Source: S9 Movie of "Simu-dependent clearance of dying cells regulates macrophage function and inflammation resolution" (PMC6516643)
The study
The authors image macrophages in living fly embryos, alter the amount of apoptosis or its clearance, and test how this affects macrophage behaviour, including after laser wounds to the epithelium. Simu is a receptor used by macrophages and glia to clear apoptotic cells.

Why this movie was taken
It compares wounded stage 15 embryos of four genotypes, viewed from the ventral side. Top left, control; top right, Df(3L)H99, lacking the genes hid, reaper and grim and so unable to undergo apoptosis; bottom left, simu mutant; bottom right, simu;Df(3L)H99 double mutant. Macrophages express GFP (crq-GAL4, UAS-GFP), shown in greyscale; cytoplasmic GFP is excluded from phagosomes. Frames are maximum projections of spinning-disk z-stacks, taken every 2 min for about 1 h; the printed clock runs from 0 to 58 min. The caption says the initial image is prewound; whether this is the 0 min frame is unclear. The wound is not marked. Scale bar 20 µm.

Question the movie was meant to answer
How do macrophages in each genotype behave after an epithelial wound, and do the genotypes differ?

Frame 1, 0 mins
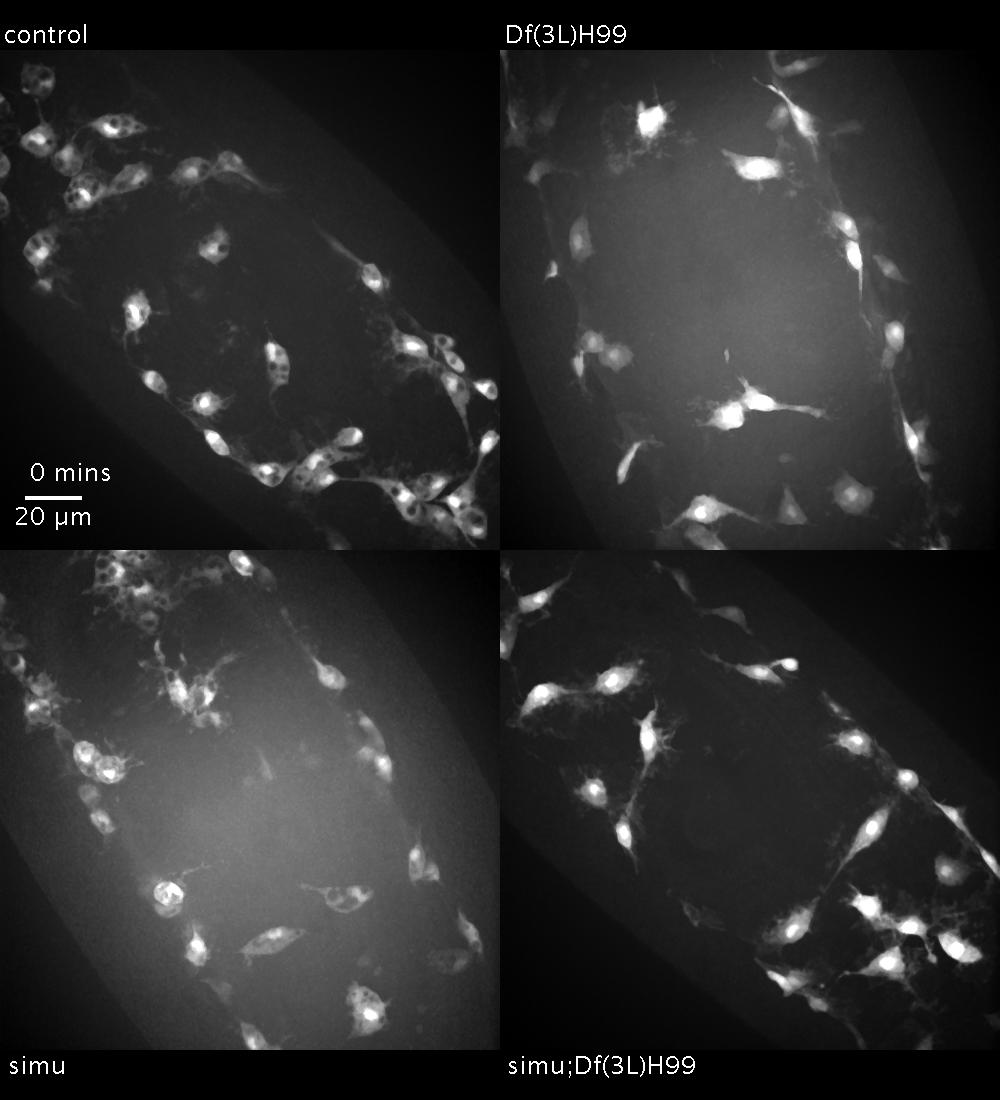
These are embryonic macrophages (hemocytes), which by stage 15 have spread through the embryo and patrol the narrow space between the ventral epidermis and the nerve cord. They crawl on actin-rich lamellipodia and filopodia and clear cells that die during development, using receptors such as Simu and Draper. In other work, epithelial wounds draw them in through signals that include hydrogen peroxide (PMC3629559). The movie asks whether corpses, or failure to clear them, change that response: H99 removes developmental apoptosis, simu impairs clearance, and the double mutant tests whether loss of Simu matters without corpses. Corpses could also help: in one study, H99 macrophages that had never eaten one failed to gather at wounds (PMC4912690).

The macrophages' contents already reflect their genotype. Control cells are riddled with dark, GFP-excluding phagosomes, the record of past meals. The H99 and simu;H99 cells are mostly solid, and many are elongated or spiky. Many simu macrophages still contain vacuoles, so engulfment is evidently not abolished, probably because other receptors contribute.

In all four embryos many macrophages are strung in lateral lines and few occupy the central ventral surface. Unwounded embryos normally keep a third row along the midline, so its absence here favours a wound that has just been made, though this frame does not prove it. All four start with roughly 11–15 cells within 60 µm of the cleared centre.

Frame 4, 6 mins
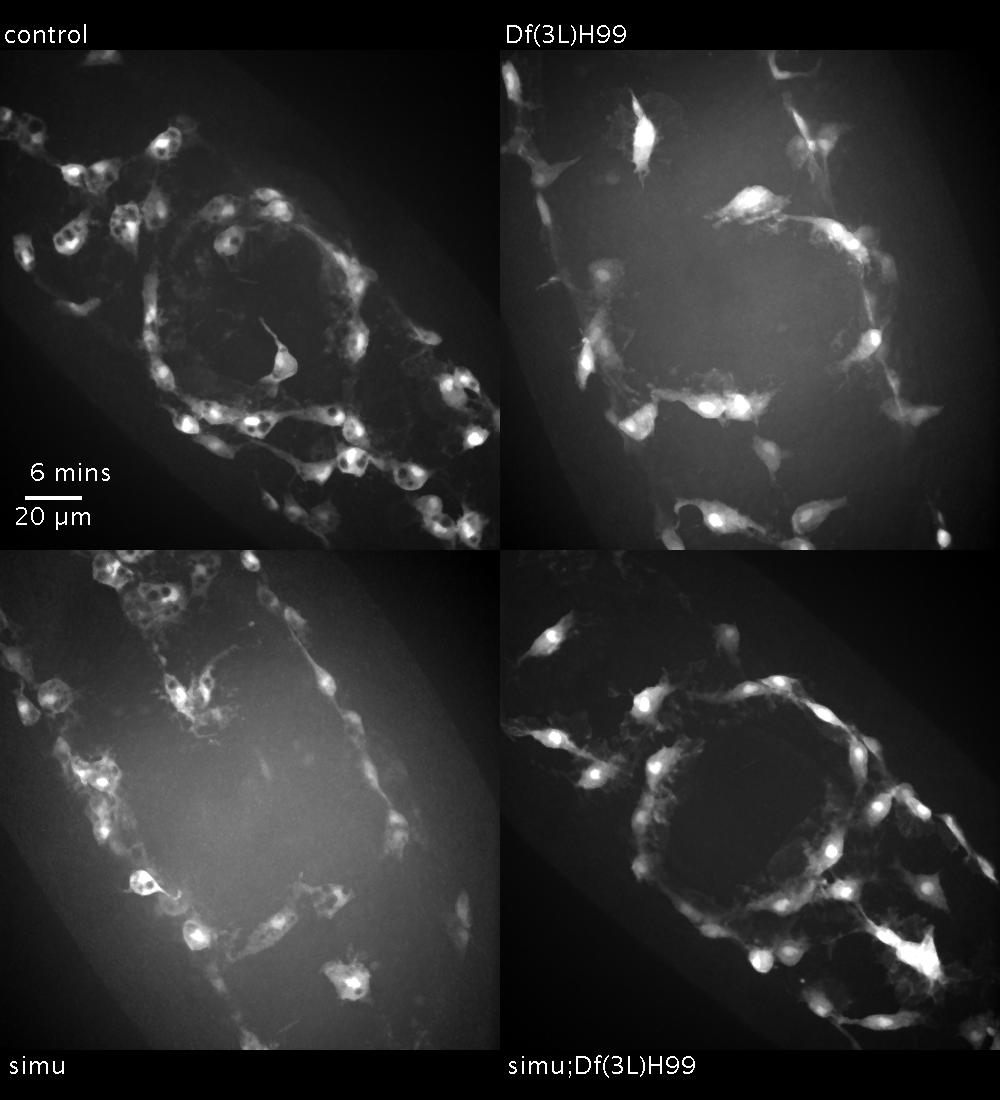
The macrophages are now responding to what is almost certainly the wound. In control and simu;H99 embryos, within 6 minutes, nearby cells have moved in and joined into a nearly closed ring roughly 75–85 µm across. In simu;H99 this shows best, with cells bending along an arc and spreading ragged lamellipodia inward. A faint circular outline nearly 60 µm wide has appeared inside their ring from 2 minutes, plausibly the wound margin, although no epithelial marker confirms it. Such speed probably reflects an early damage cue such as hydrogen peroxide polarising actin toward the injury, though no cue is imaged here. Two control cells remain inside the ring, one now with a long, thin process.

Control cells arrive still full of phagosomes, so past meals do not prevent a response. H99 macrophages form only separate arcs, although about as many started within 60 µm as in simu;H99, so a shortage of neighbours is not an obvious explanation; lack of priming by corpses is one possibility. The simu cells have responded least: they largely keep to their lateral rows, while two toward the lower side draw together and a branched pair hardly moves. One embryo per genotype cannot yet separate slower sensing from differences in wound size.

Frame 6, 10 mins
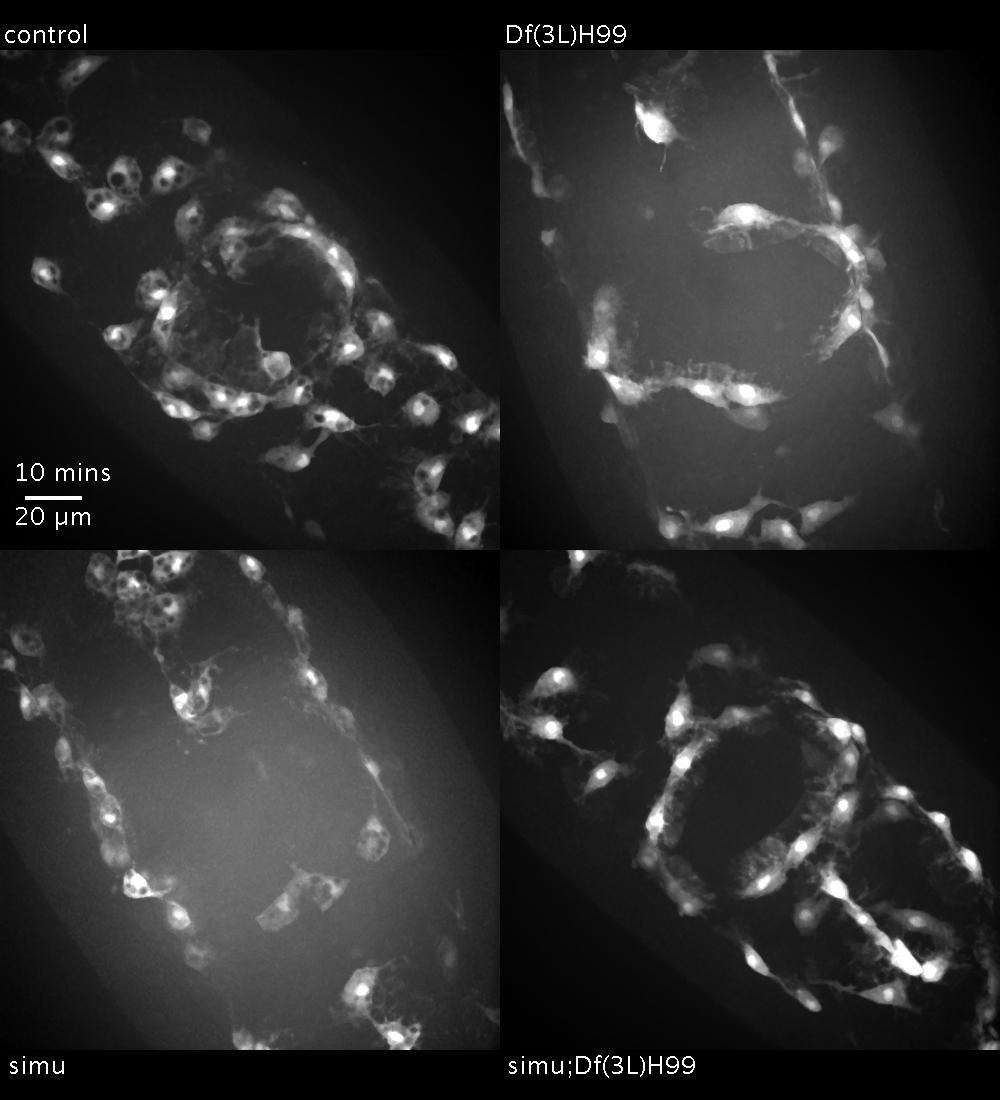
The ring macrophages have turned from assembling to pushing inward. In simu;H99, cells along both flanks spread broad, fringed lamellipodia into the cleared area and narrow it from about 87 to 61 µm across in 4 minutes, while a gap opens low in the ring. The ring is therefore a set of individually crawling cells, not one contracting band. The control ring also tightens, by roughly 15 µm, and more cells crowd outside it. Inward crawling probably drives this, perhaps helped by a closing epithelial margin, which is unlabelled.

H99 cells follow the same programme more slowly: their separate arcs now face inward and have drawn about 10 µm closer, the lower one with a scalloped lamella. The rounded outlines in these sheets could be early uptake of wound debris, but ruffles would look similar.

The simu response remains weak. The lower pair compacts and shifts slightly inward, and a neighbour leaves the lateral row, but no ring forms. So far, loss of Simu without apoptosis has not prevented recruitment, hinting that uncleared corpses matter.

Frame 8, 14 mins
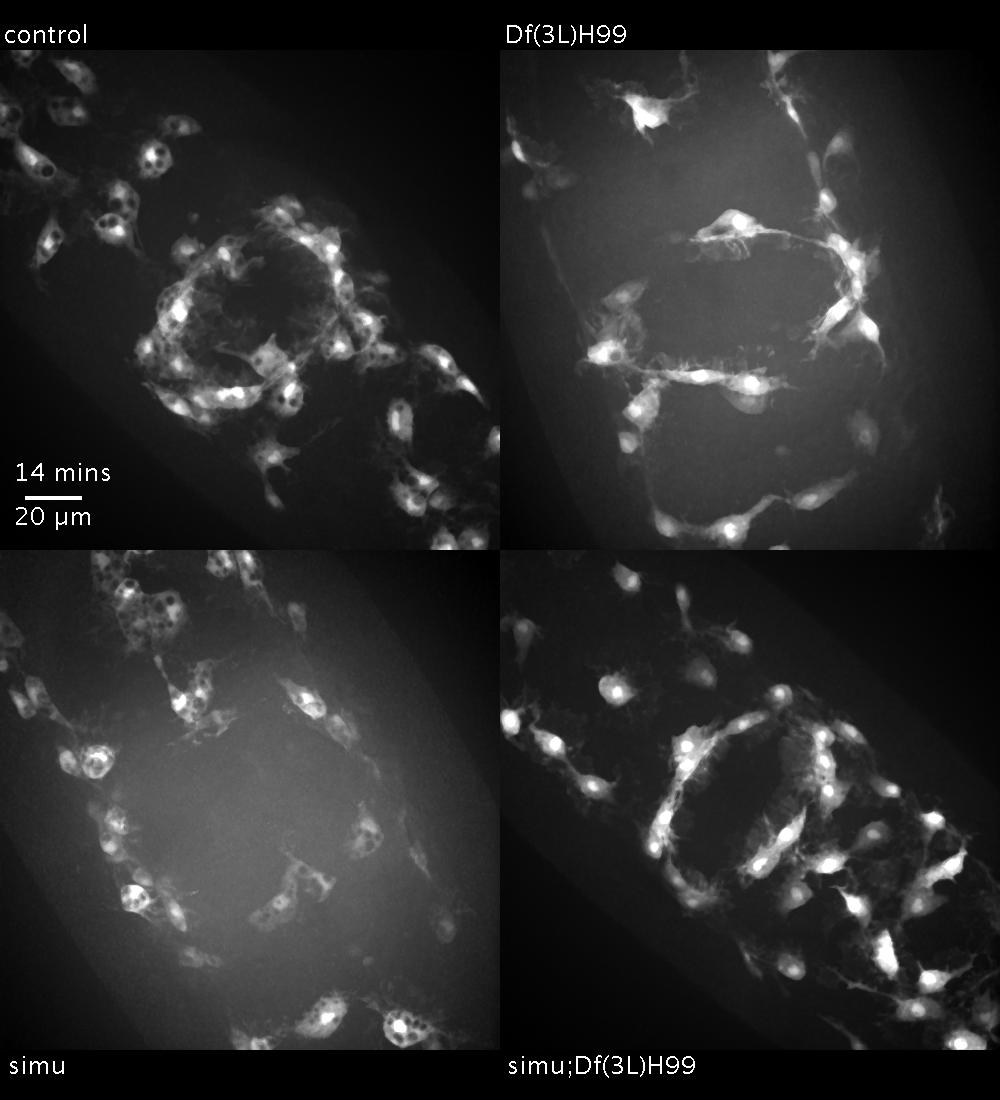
The macrophages are still driving inward, with little loss of speed in the control. The openings in control and simu;H99 each shrink from about 61 to 49 µm in 4 minutes, roughly 3 µm per minute. In the control, stragglers from one flank merge into the ring, and the inner cell draws back its long process and settles against the rim, so the ring thickens as it tightens. Directed lamellipodial crawling, with new cells arriving behind, can explain both.

In simu;H99, the flanks do not advance equally: a lower pair moves inward and separates from the cells above, while a chain outside breaks into single crawling cells, again showing that these contacts are loose. H99 recruitment also continues: the facing arcs draw closer by several micrometres and more macrophages gather around them, although their lamellae have shrunk, consistent with cycles of protrusion and retraction.

The simu cells are not frozen. The lateral rows loosen and two cells edge inward from one, but they form at most a sparse outline around a clear area still nearly 80 µm wide. They can evidently move and started about as close to it as the others, so weaker recruitment might reflect poor detection of the wound or competing corpses.

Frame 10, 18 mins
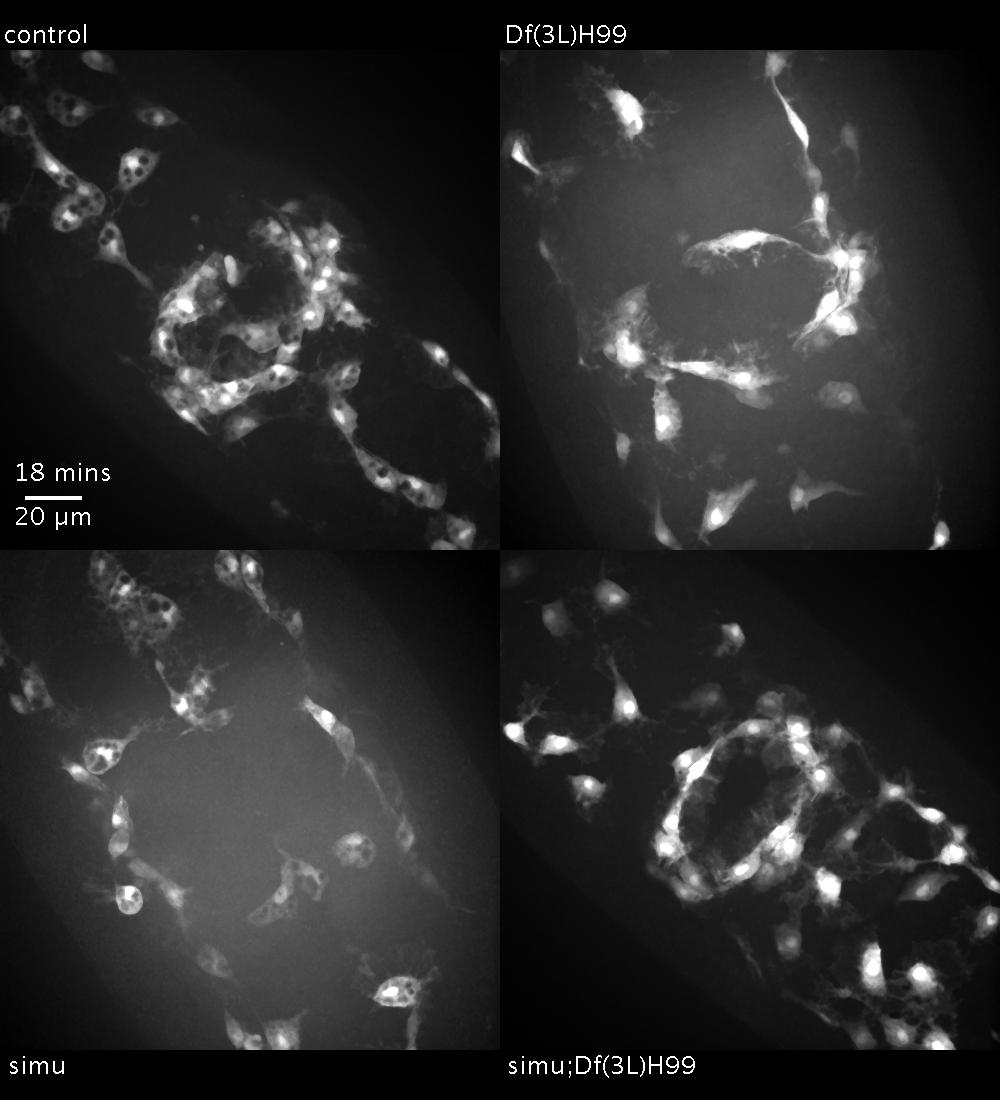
Control and simu;H99 macrophages keep closing in on the wound. In simu;H99, the opening narrows from about 49 to 39 µm as the two separated groups on one flank first bridge with a thin process; then an outside cell reaches the rim and the low gap fills, leaving a continuous oval. Because the gap is sealed by new contacts and an arriving cell, this supports crawling rather than contraction of a band. Control cells crowd inward, and the inner cell flattens across the opening, probably spreading over damaged material. A straggler joins the rim while a vacuolated cell farther out extends a long process toward it, so attraction apparently still reaches beyond the ring.

H99 arcs stay open, but the upper and lower arcs draw closer again and a cell below crawls roughly 10 µm toward the wound, so recruitment is slow but persistent. Another chain there breaks into single cells.

The simu macrophages lengthen, round up and put out processes, yet their net inward movement is small and the upper branched pair stays put. They are active but poorly directed to the wound, although wound position is inferred here.

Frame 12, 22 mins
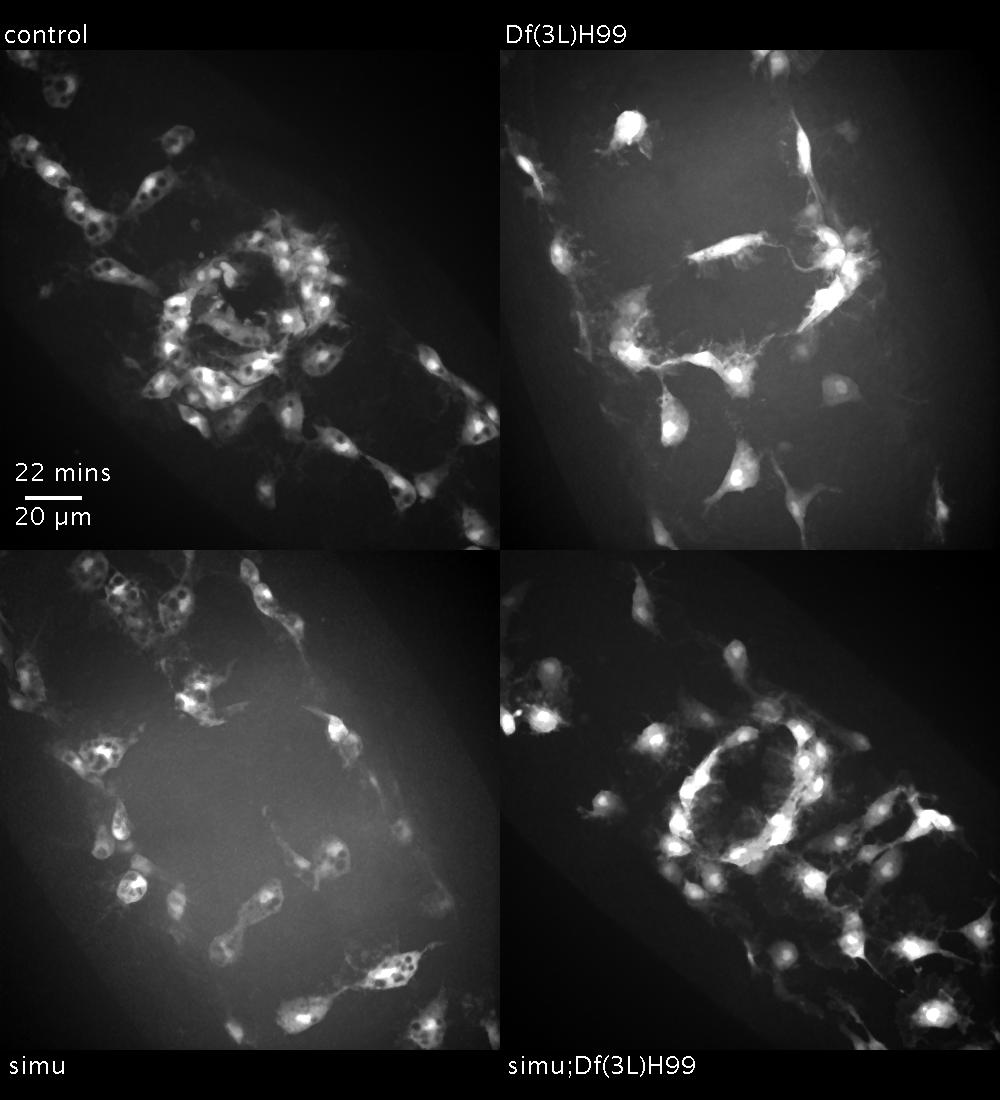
The wound response is moving from recruitment to work at the rim. In simu;H99, the rim macrophages thin into a smoother oval and hold a dense fringe of lamellipodia over the cleared area. The lower end draws inward by several micrometres, leaving a few cells behind as an outer row, so the rim narrows without keeping all its members. In control, the chain on one side streams toward the ring by about 10–20 µm, showing that attraction persists, while the inner cell stretches raggedly across the opening, probably handling debris.

H99 macrophages partly connect: the lower arc sends a thin process to the lateral cluster, as another cell crawls up from below. The upper cell contracts, leaving a thread.

In simu, the lower pair finally separates, each cell linking to a different neighbour, and a thin process extends from one of them toward the cleared centre, while the upper branched pair stays close together. These cells can remodel and change partners, but still form no ring, which favours weak guidance over lost motility.

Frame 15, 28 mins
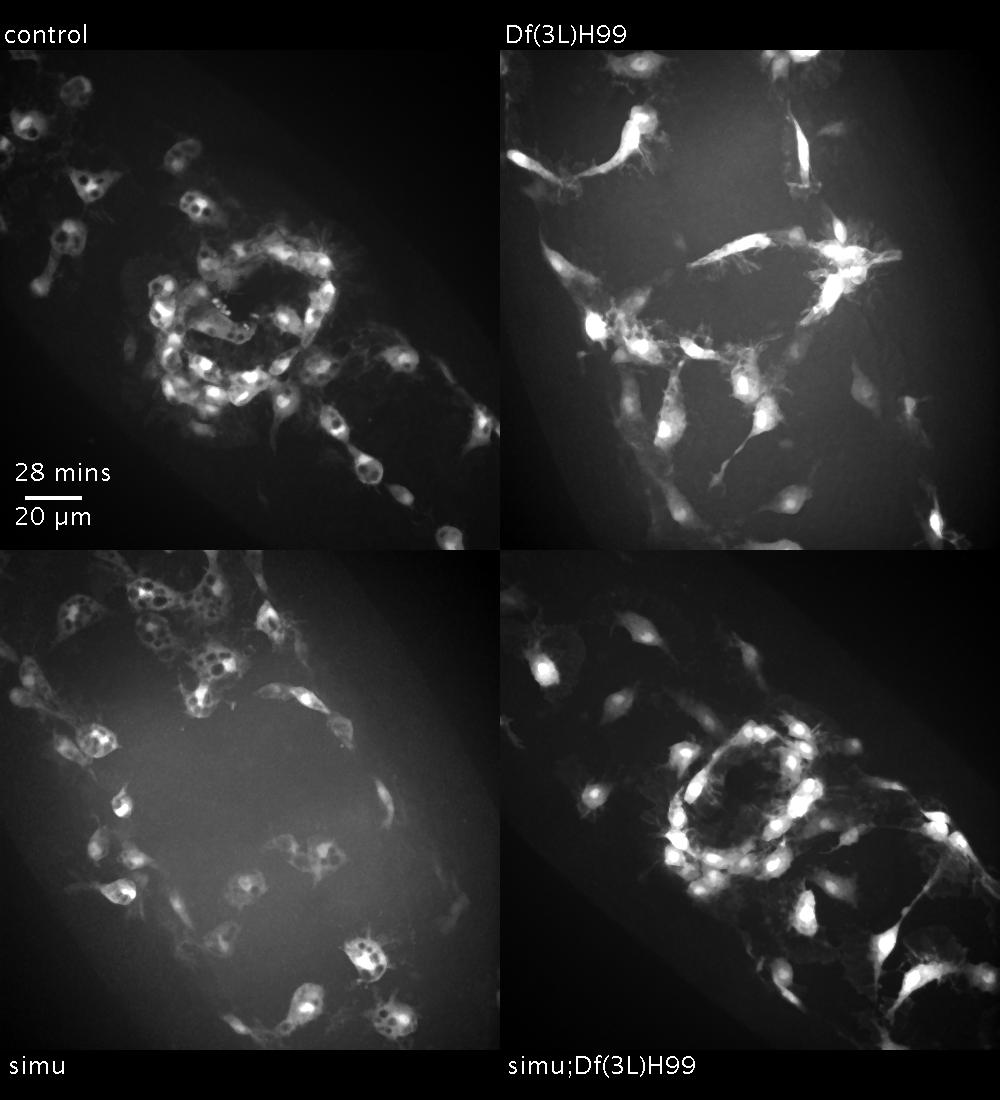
The macrophages are now at a plateau: rim cells hold position and rearrange while a few latecomers arrive. In simu;H99 the smooth oval resolves into rounded, individual cells, and its lower outer row packs against it, yet the opening barely shrinks. Inward lamellipodia persist, so active protrusion is not producing net advance, perhaps because the wound margin holds the cells. Nearby outside cells stay put or link to distant partners, suggesting that the cue's reach has limits.

In control, a vacuolated straggler joins the rim and another approaches, but others farther out scatter. The inner cell pulls back toward one flank, leaving small bright beads, possibly membrane remnants or handled debris.

H99 recruitment is late rather than absent: the lower cell reaches the arc trailing a tail, another joins its end, and the upper cell bridges to the lateral cluster.

In simu, the thin inward process retracts while a cell in the opposite row reaches inward. Cell pairs separate without converging, which again fits exploration without sustained guidance.

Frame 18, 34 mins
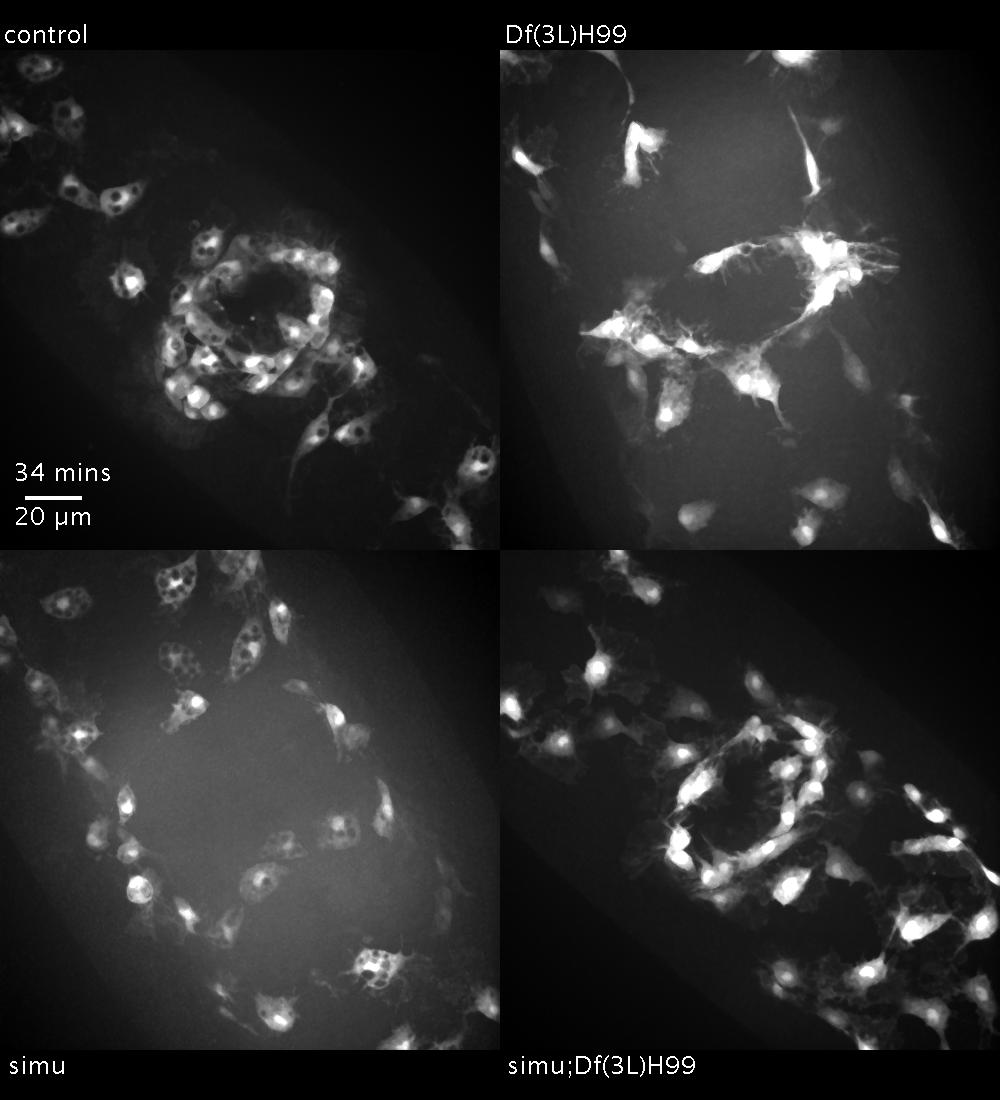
The macrophages keep turning over at the rim, with some still arriving while contacts loosen elsewhere. In control, a vacuolated cell joins the rim and two stragglers close in, but another detaches from the flank and crawls about 10 µm away. One departure cannot show that retention is weakening; the cell may only be exploring. The inner cell has merged with the flank, leaving the opening nearly empty.

In simu;H99, rim cells stretch and expose gaps, and the oval lengthens slightly despite inward protrusions. One cell steps inside while another approaches from outside, so loosening does not mean attraction has ended.

H99 lags behind: its lower arc now bridges to the lateral cluster and the lower cells bunch up. The upper cell keeps its link to that cluster but shortens and shifts by only about 7 µm, leaving the opposite side open.

In simu, the upper pair separates and some lower cells edge inward into a loose strand. That is modest late movement, not a packed ring, so guidance is perhaps weak or delayed rather than absent.

